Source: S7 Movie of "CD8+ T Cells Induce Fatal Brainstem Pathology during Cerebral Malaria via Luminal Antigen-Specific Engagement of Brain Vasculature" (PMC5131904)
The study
The authors infect mice with Plasmodium berghei ANKA, a model of cerebral malaria, and use intravital two-photon microscopy and other methods to ask how immune cells and brain blood vessels take part in the disease.

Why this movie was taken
It is part of the description of parasite-specific CD8+ T cells in the living brain. A wild type mouse was seeded with 10,000 naive mCerulean+ OT-I CD8+ T cells (recognising an ovalbumin peptide), then infected with parasites expressing OVA and mCherry. It was imaged through a thinned skull window on day 6 after infection, when mice have symptoms. Green: the T cells (labelled CTLs). Red: blood vessels, labelled by an intravenous tracer (Evans blue in the related movies; not stated for this one). Green over red looks yellow. Single magnified panel; a title card overlies the opening. The authors' circle marks one T cell and a dotted line its path. Printed clock in hours:minutes, starting at 00:00; frame interval not stated. Scale bar 10 µm.

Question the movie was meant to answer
How does the marked T cell behave relative to the vessel, and does the distribution of the red signal around it change or stay the same?

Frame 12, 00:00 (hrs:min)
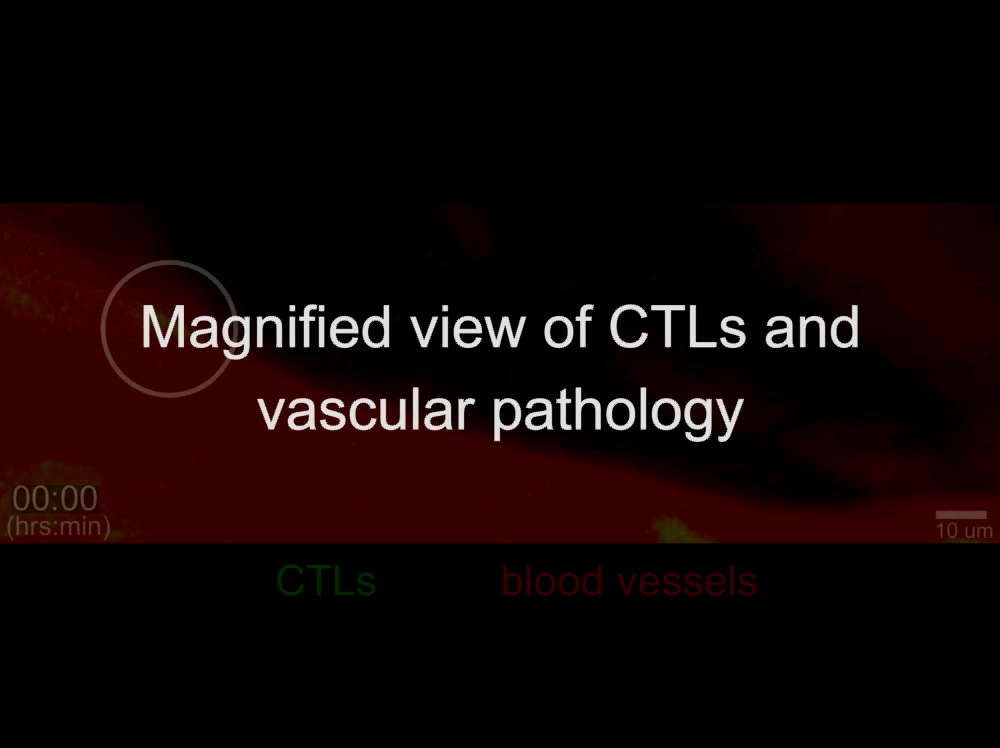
The system is a large surface vessel of the brain, seen through the thinned skull, with parasite-specific CD8+ T cells at its wall. It is more than 50 µm across, and the paper's wider view of the same recording shows it joining another large vessel in a common trunk, so it is probably a surface venule or vein. Endothelial cells sealed by tight junctions normally keep plasma proteins, and any tracer bound to them, inside the lumen. The OT-I cells were primed elsewhere, probably mainly in the spleen, and arrive in the blood. In this model, brain endothelium cross-presents parasite antigen (PMC4457820), so a CTL at the wall may recognise the endothelial cell itself, and CD8+ T cells are needed for the disease. The movie asks whether the barrier around one such cell holds or leaks.

At time zero on day 6, with the title card dimming the view, tracer fills the lumen and falls off at a fairly clear border with dark perivascular tissue. The marked T cell is faint and lies at that border; whether it is inside or outside the endothelium cannot be told. A few other T cells overlap the vessel. The weaker tracer beyond the wall belongs to a broader neighbouring branch and a narrow side vessel, both of which run to this vessel, not to earlier leakage. This is the baseline, but one stretch of wall cannot vouch for the barrier elsewhere.

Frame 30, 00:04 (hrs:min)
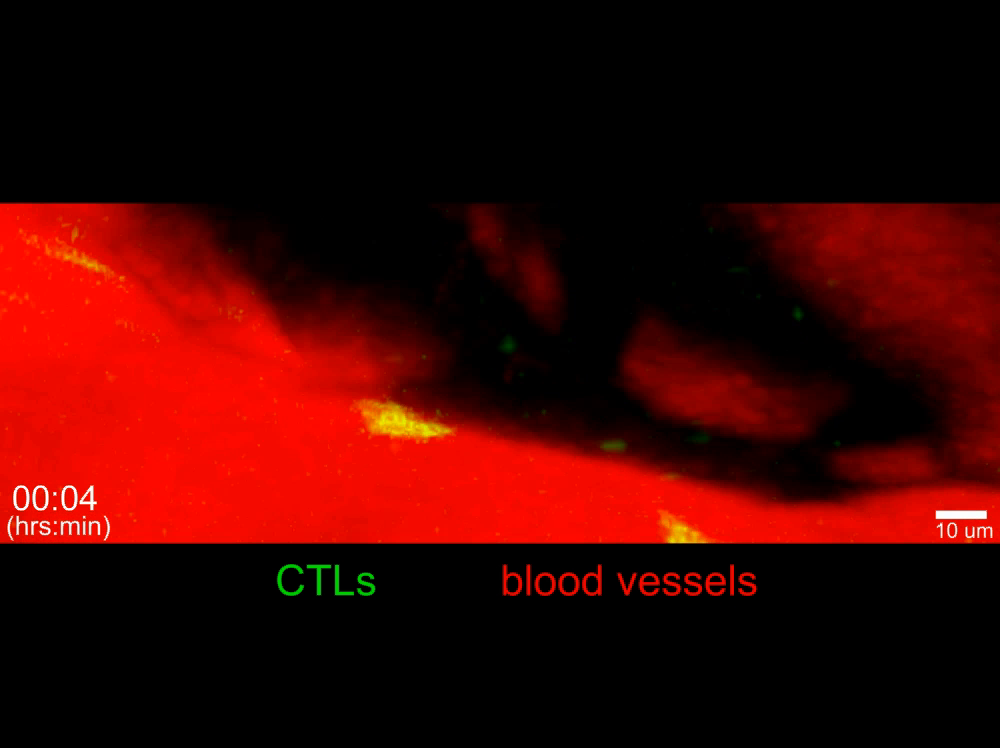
The marked CTL is crawling along the venule wall. It follows the border for about 50 µm in four minutes, roughly 12 µm/min. Free blood flow would carry a cell away far faster, so this is adhesive crawling, in other systems supported by integrins such as LFA-1 binding endothelial ICAM-1. Another CTL over the same lumen hardly moves, so passive drift of the tissue does not explain the path.

The vessel border changes abruptly. It is still sharp at three minutes, but by four minutes tracer haze covers perivascular tissue beside and behind the cell, along some 50 µm of wall or more. This fits plasma escaping across the endothelium, probably through loosened junctions, though the endothelial cells are unlabelled. In the paper's wider view, neighbouring vessels keep their position and outline through this step, so a general shift of tissue or focus is unlikely. The timing near the cell does not prove that the CTL caused it.

Beyond the wall, tracer columns separated by dark gaps slide along the narrow side vessel toward the venule at roughly 12 to 20 µm/min. This is near-stagnant drainage, and its direction supports a vein; the gaps are probably unlabelled blood cells.

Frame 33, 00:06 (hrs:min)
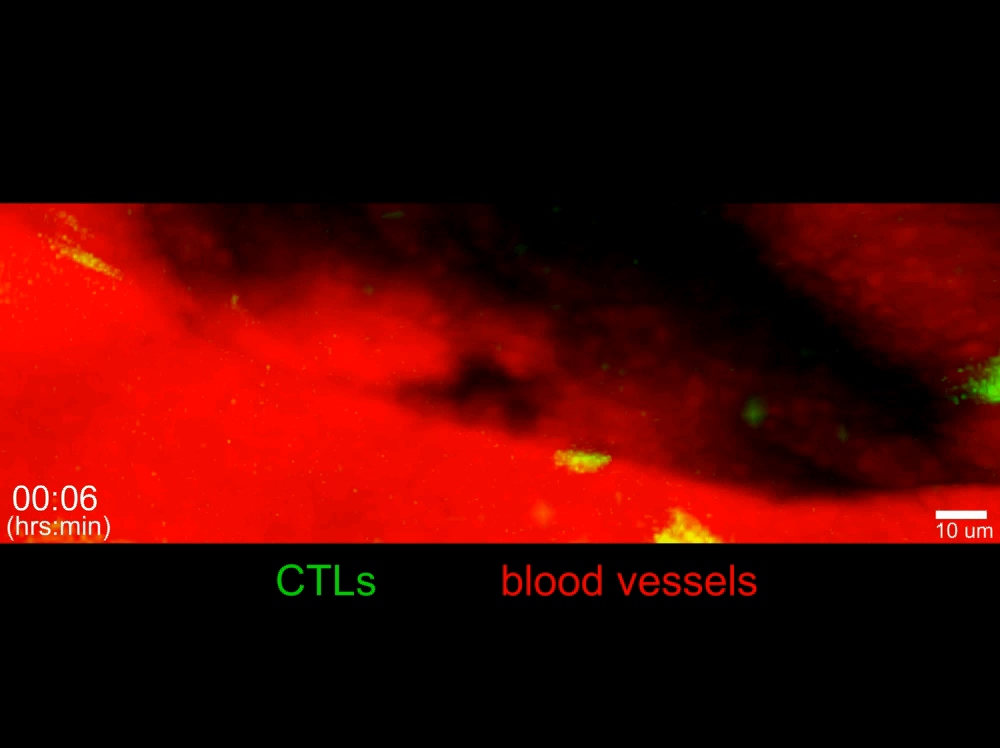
The marked CTL keeps crawling along the venule wall, covering about 37 µm in roughly two minutes, faster than before but still far slower than free blood flow. It stays at the lumen border and shortens from about 21 to 12 µm while its visible area more than halves, so it has drawn in its extended body, or part of it has left the imaged depth. The CTL over the lumen further along holds its place.

Tracer has brightened and spread through the perivascular tissue the cell has passed. By 00:06 a dimmer haze also lies beside the cell and 20 µm or more ahead of it, on wall it has not yet reached, so the spread is overtaking the cell. This growth strengthens the case for plasma leakage. A dark pocket still lies between the lumen and the bright haze, so tracer probably entered further back or at another depth and spread through the perivascular space, rather than crossing the wall evenly.

The tracer columns in the narrow side vessel fade at 00:05 and can no longer be made out at 00:06. That vessel may have been compressed or cut off, or only hidden by haze. The CTL's role is still only an association. Another CTL has appeared at the far edge, across the dark tissue.

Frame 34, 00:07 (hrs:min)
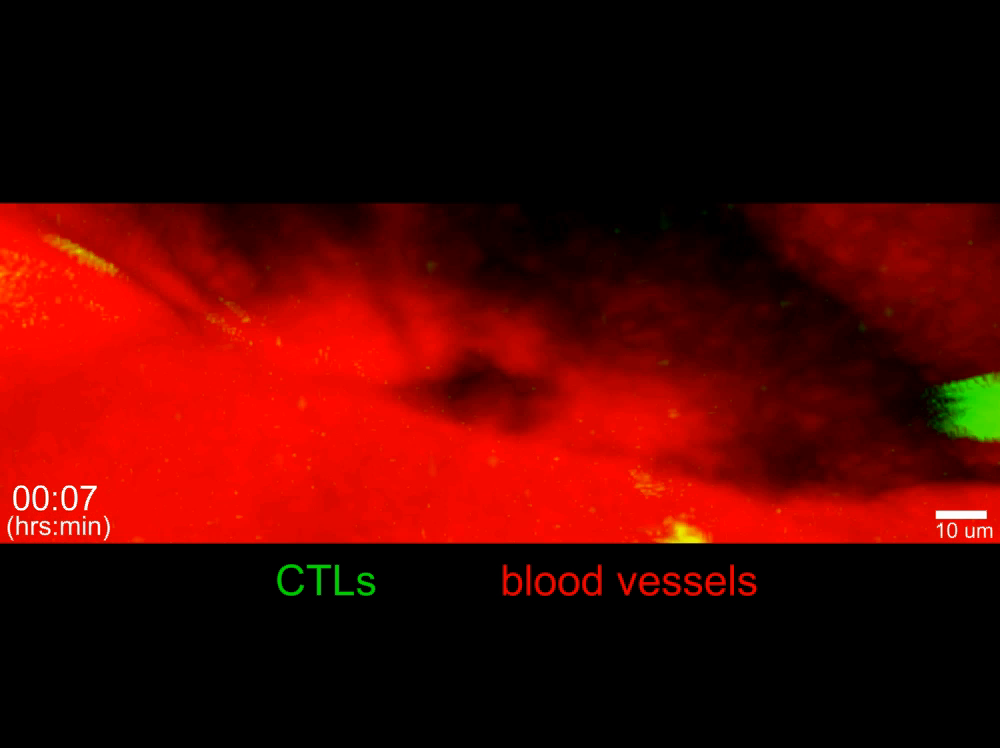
The leak-like tracer signal now extends along the venule beside and ahead of the marked CTL, while the cell keeps crawling. The CTL moves about 14 µm further along the wall in roughly a minute, slower than in the minute before. It looks fainter and broken into streaks, so little of it remains in the imaged depth or it moved during the scan; nothing shows cell damage.

Perivascular tissue that was only dimly labelled beside and just ahead of the cell now holds bright tracer, and the border there is lost. A darker strip still separates part of this haze from the lumen, so tracer may be spreading along the perivascular space as well as crossing the wall locally. Such rapid local spread fits plasma escaping across the endothelium.

The neighbouring branch vessel does not change in brightness, and in the paper's wider view other vessels keep their outlines, so a depth shift is not the main cause. The CTL at the far edge looks larger because more of it has come into view. Almost no tracer lies under it, so it is in the tissue between the vessels, outside either lumen. The marked cell's role in the leak remains an association.

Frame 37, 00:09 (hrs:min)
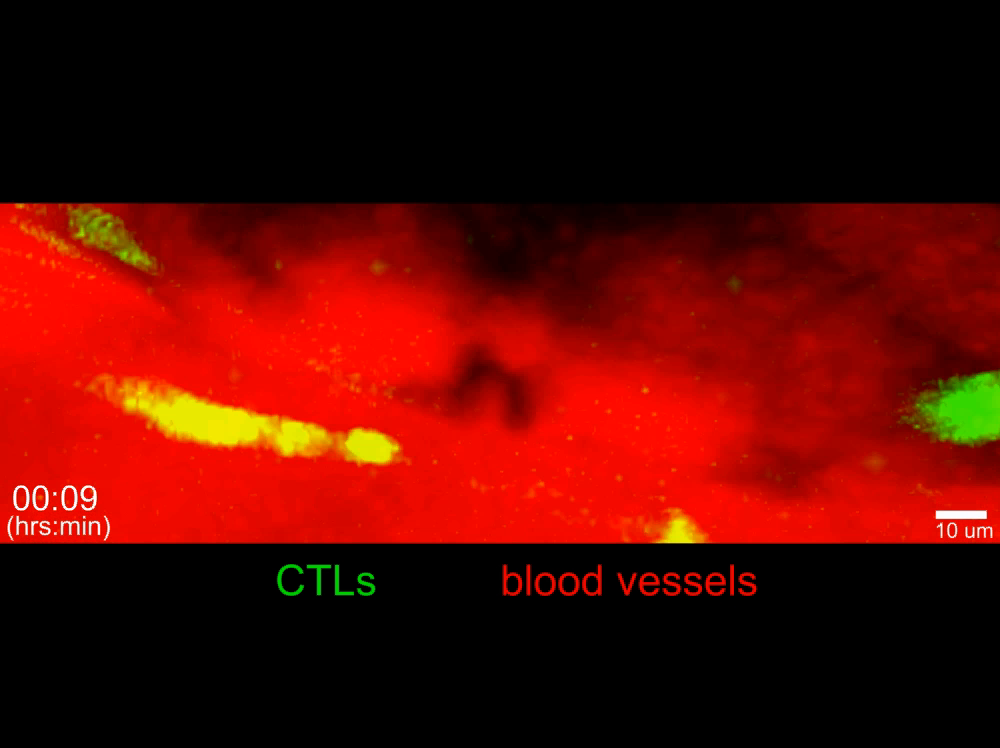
The leak-like tracer signal now extends across most of the perivascular tissue beside the venule, as expected if plasma keeps escaping and spreading outward. The dark tissue that separated the lumen from the neighbouring branch vessel brightens progressively over about two minutes, and the dark pocket near the wall shrinks by about a third. The branch vessel itself brightens only slightly, which argues against an overall rise in signal. Some tissue farther out stays dark.

The marked CTL can no longer be identified where it was crawling. It may have left the imaged depth, detached or crossed the wall; none of these is visible. The CTL over the lumen further along holds its place, so firm adhesion persists nearby.

A bright, segmented CTL signal about 65 µm long has appeared over the lumen within about a minute. That is too long for one T cell at rest. In the paper's wider view it continues at this moment as a dotted line more than 100 µm further along the vessel, so it is most likely one or a few CTLs carried by the blood and recorded at successive positions. Flow in the lumen is therefore fast next to the crawling of adherent cells.

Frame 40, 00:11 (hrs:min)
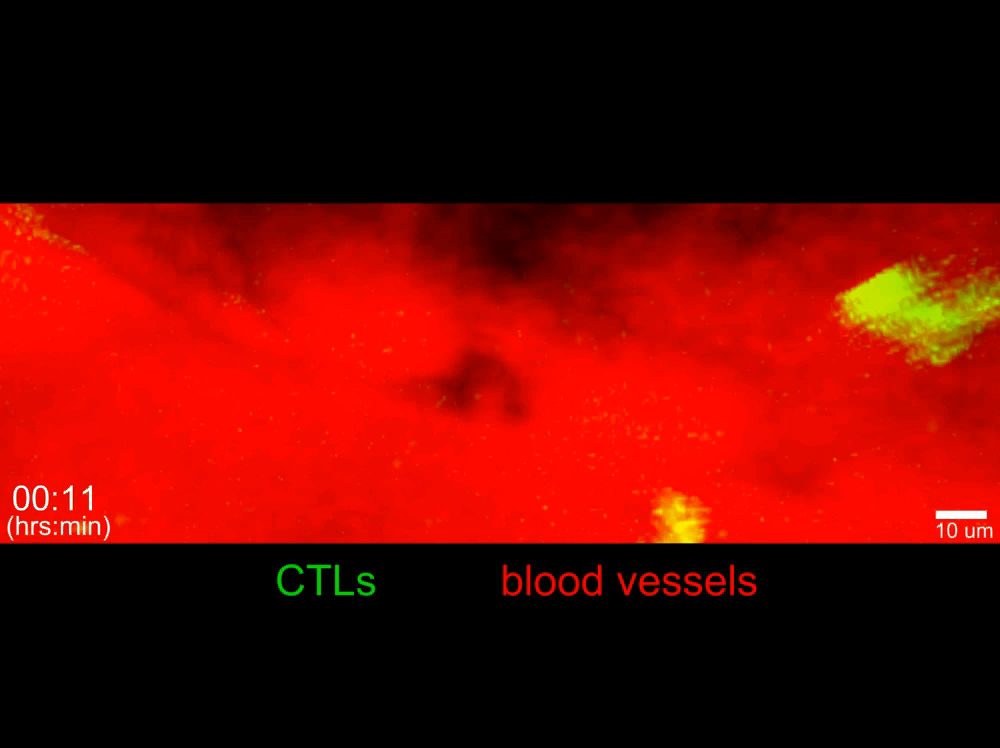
Tracer keeps filling the perivascular tissue, so the lumen and its surroundings are now hard to tell apart along much of the venule. Not all of the rise is leakage. Between 00:09 and 00:10 the signal steps up across the whole view, including the lumen and, by about a quarter or more, other vessels far from the leak in the paper's wider view. The tissue gains more than that, by about half, and goes on brightening to 00:11, so plasma still appears to be spreading outward. The dark pocket near the wall shrinks but keeps its place and arched outline. Some tissue farther out remains dark.

The long CTL signal over the lumen is gone within about a minute, as expected of cells carried past by the blood. The CTL held over the lumen stays put. The far-edge CTL moves throughout, by about 11 µm in the first minute and 15 µm in the next, and becomes irregular, as expected of a motile T cell. Its overlap with tracer no longer shows whether it is inside a vessel. The marked CTL has not reappeared, so the continued spread does not require it to be visibly present.

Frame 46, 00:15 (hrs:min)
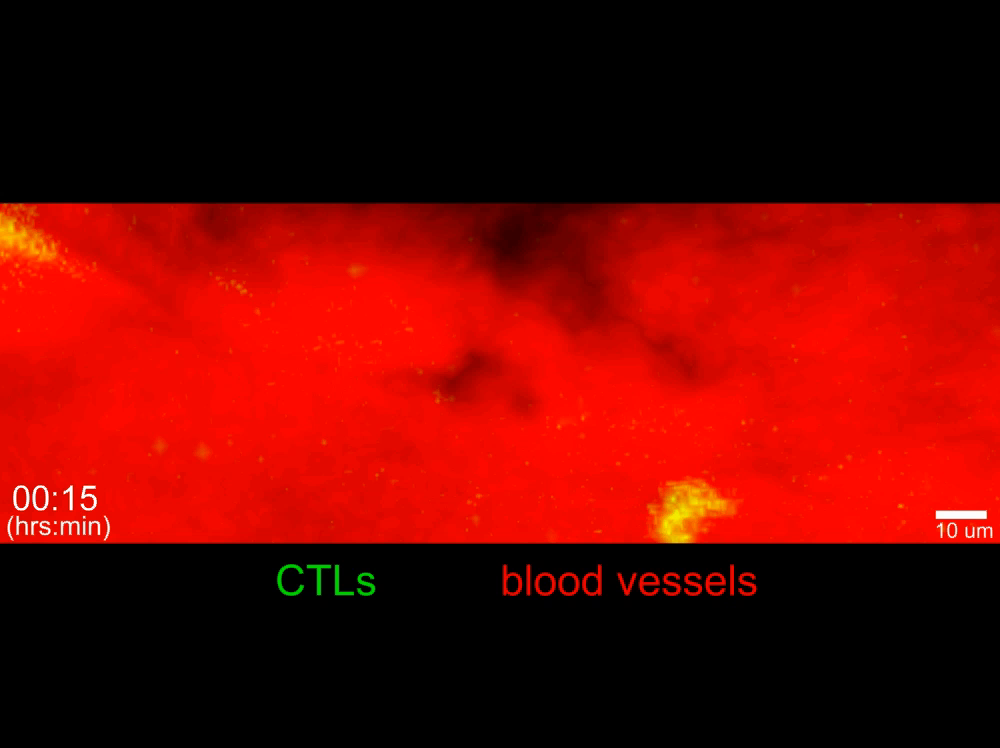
The tracer has stopped advancing steadily and now shifts locally, while the CTLs show three distinct behaviours. The lumen border remains lost, so the earlier spread has not reversed. However, a tongue of tissue beyond the venule darkens between 00:11 and 00:15, and the dark pocket changes shape and partly splits, while tissue near the far edge brightens. Leaked plasma protein would be unlikely to clear this fast, so small tissue movements probably contribute. The lumen signal is also near saturation, which could hide further leakage.

The far-edge CTL crawls at roughly 14 to 16 µm/min until it meets the edge of the field, and is out of view by 00:14. Its two-lobed outline fits one branched cell: the paper's wider view shows a single CTL with a body and trailing projections, about 23 µm long in all, typical of a migrating T cell.

The CTL over the lumen stays attached but changes shape, ending as a curved cell at 00:15, so it is held yet active, probably probing the endothelium. Another segmented CTL signal about 55 µm long crosses the lumen at 00:14 and is gone by 00:15, consistent with a cell carried past in the blood. The marked CTL remains absent.

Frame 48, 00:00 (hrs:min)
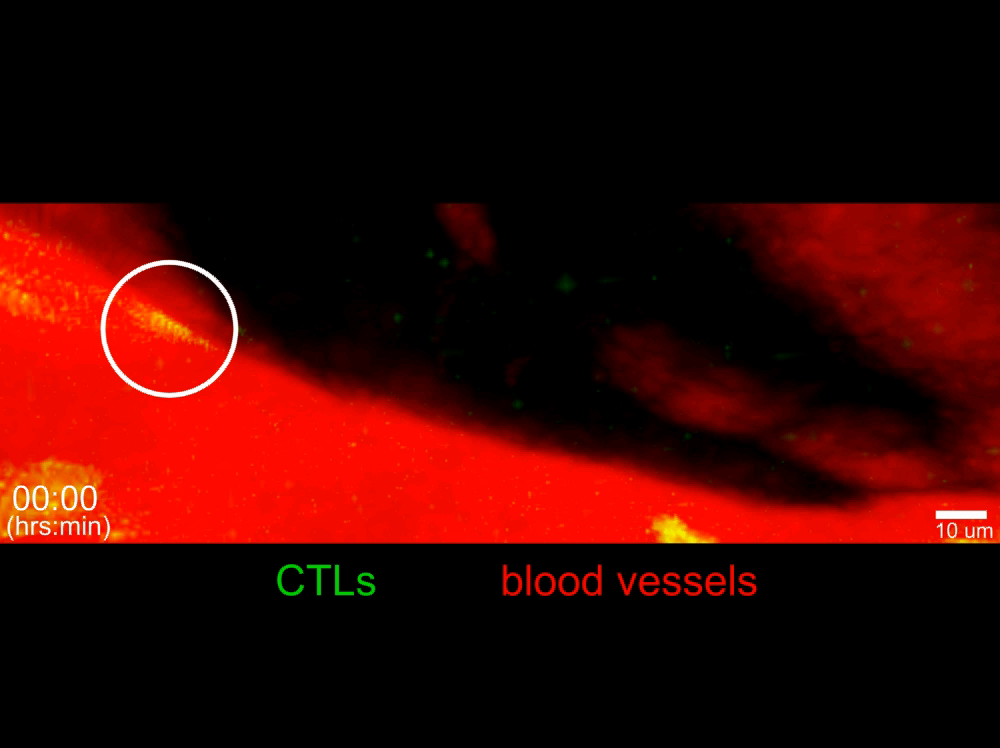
The sequence has restarted: the clock is back at 00:00 and the circle marks the tracked CTL, so the sharp vessel border is the starting state again, not a barrier that resealed. Without the title card, the CTL is clearly visible, about 20 µm long and stretched along the venule wall, which fits adhesive crawling rather than free flow. It overlaps tracer at the lumen edge, so it is probably on the luminal face, although depth blur leaves this unproven.

Tracer is largely confined to the lumen, with only a faint haze just outside the wall. The separate weaker signals are tracer columns in a narrow side vessel that meets the venule, and a broader neighbouring branch. By 00:15 most of the dark perivascular tissue had filled, so the net change is large and fits plasma leaking across the endothelium. The CTL over the lumen further along is close to its 00:15 position, which supports lasting adhesion and argues against large sideways drift.

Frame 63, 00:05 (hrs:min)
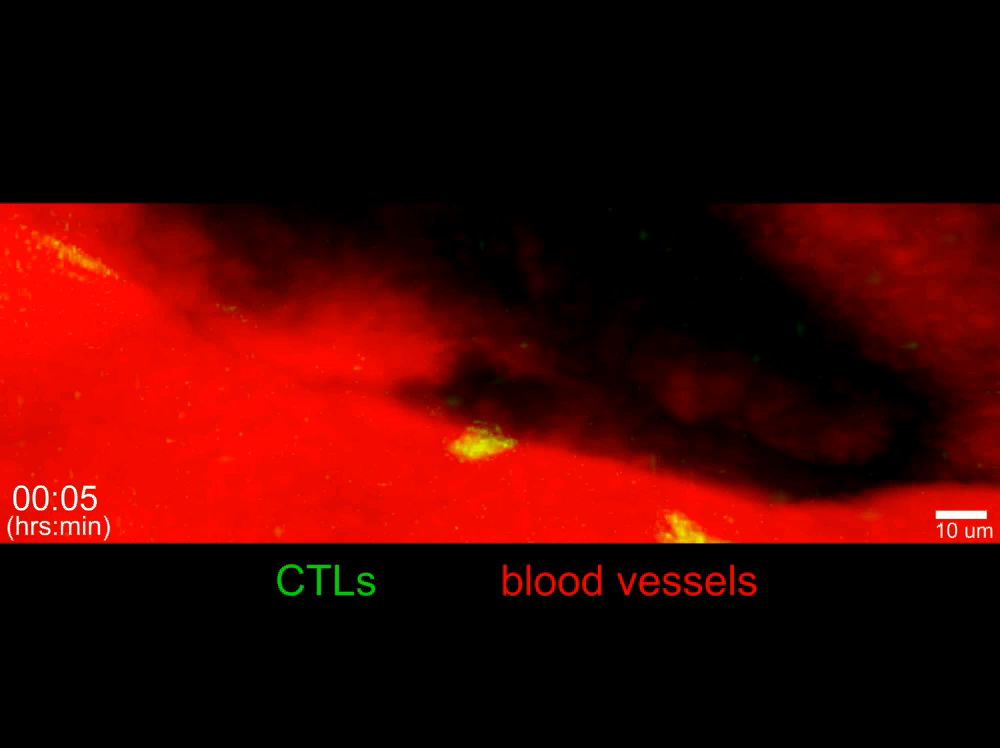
The replay shows the order of events more clearly: the marked CTL crawls on, and the bright leak-like signal appears behind it. The cell covers about 67 µm in five minutes, or 13 µm/min, and stays at the lumen border. It shortens from about 21 to 14 µm between 00:04 and 00:05 without stopping, which fits a crawling T cell drawing in its trailing part.

Until 00:03 the border stays distinct. By 00:04 tracer haze covers the perivascular tissue beside and behind the cell, where it had passed one to three minutes earlier. By 00:05 the haze there is brighter and wider, while the tissue ahead shows only a faint rise and the wall edge stays sharp. A thin dark line partly separates the haze from the lumen, probably the wall or tissue next to it.

This order fits the barrier opening after the CTL's passage, but does not prove cause. Another elongated CTL stays near the wall further back, close to the leaking stretch, so it could also be involved. In the narrow side vessel, tracer columns slide slowly toward the venule until 00:04 and fade at 00:05, just after the leak begins. Compression by escaping fluid is one possible reason, a guess here.

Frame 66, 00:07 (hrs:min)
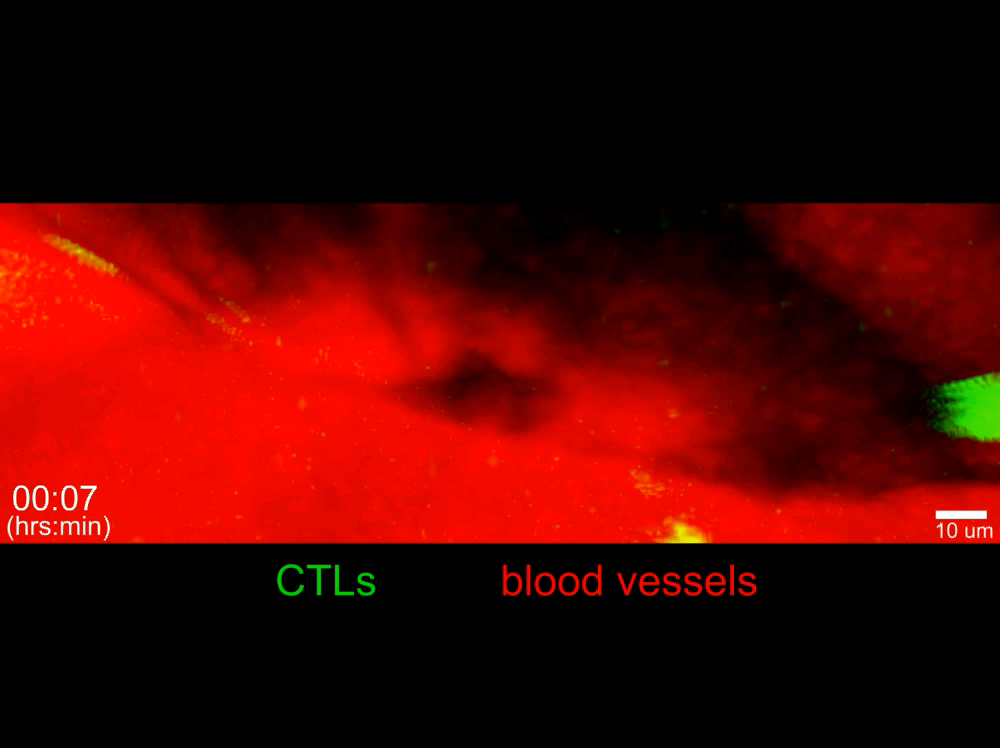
The marked CTL keeps crawling along the venule wall as leak-like tracer fills the tissue beside it, in two steps. From 00:05 to 00:06 the cell advances about 20 µm, its fastest minute so far, and a dim haze develops beside it and ahead of it. In the following minute it moves roughly 14 µm, and the haze along the stretch it has just travelled becomes nearly as bright as the lumen. This fits plasma escaping and spreading in the perivascular space.

The haze has now overtaken the cell: tissue ahead of it gains tracer before the cell arrives. Tracer is therefore probably arriving along the perivascular space from the site further back, or entering at several sites, so the cell's position does not pinpoint a leak.

At 00:07 the marked CTL is reduced to faint streaks, so most of it has left the imaged depth or it moved during the scan. The far-edge CTL looks large because it has crawled into view. The dark pocket stays put, which argues against a large sideways shift, and the neighbouring branch vessel keeps its brightness.

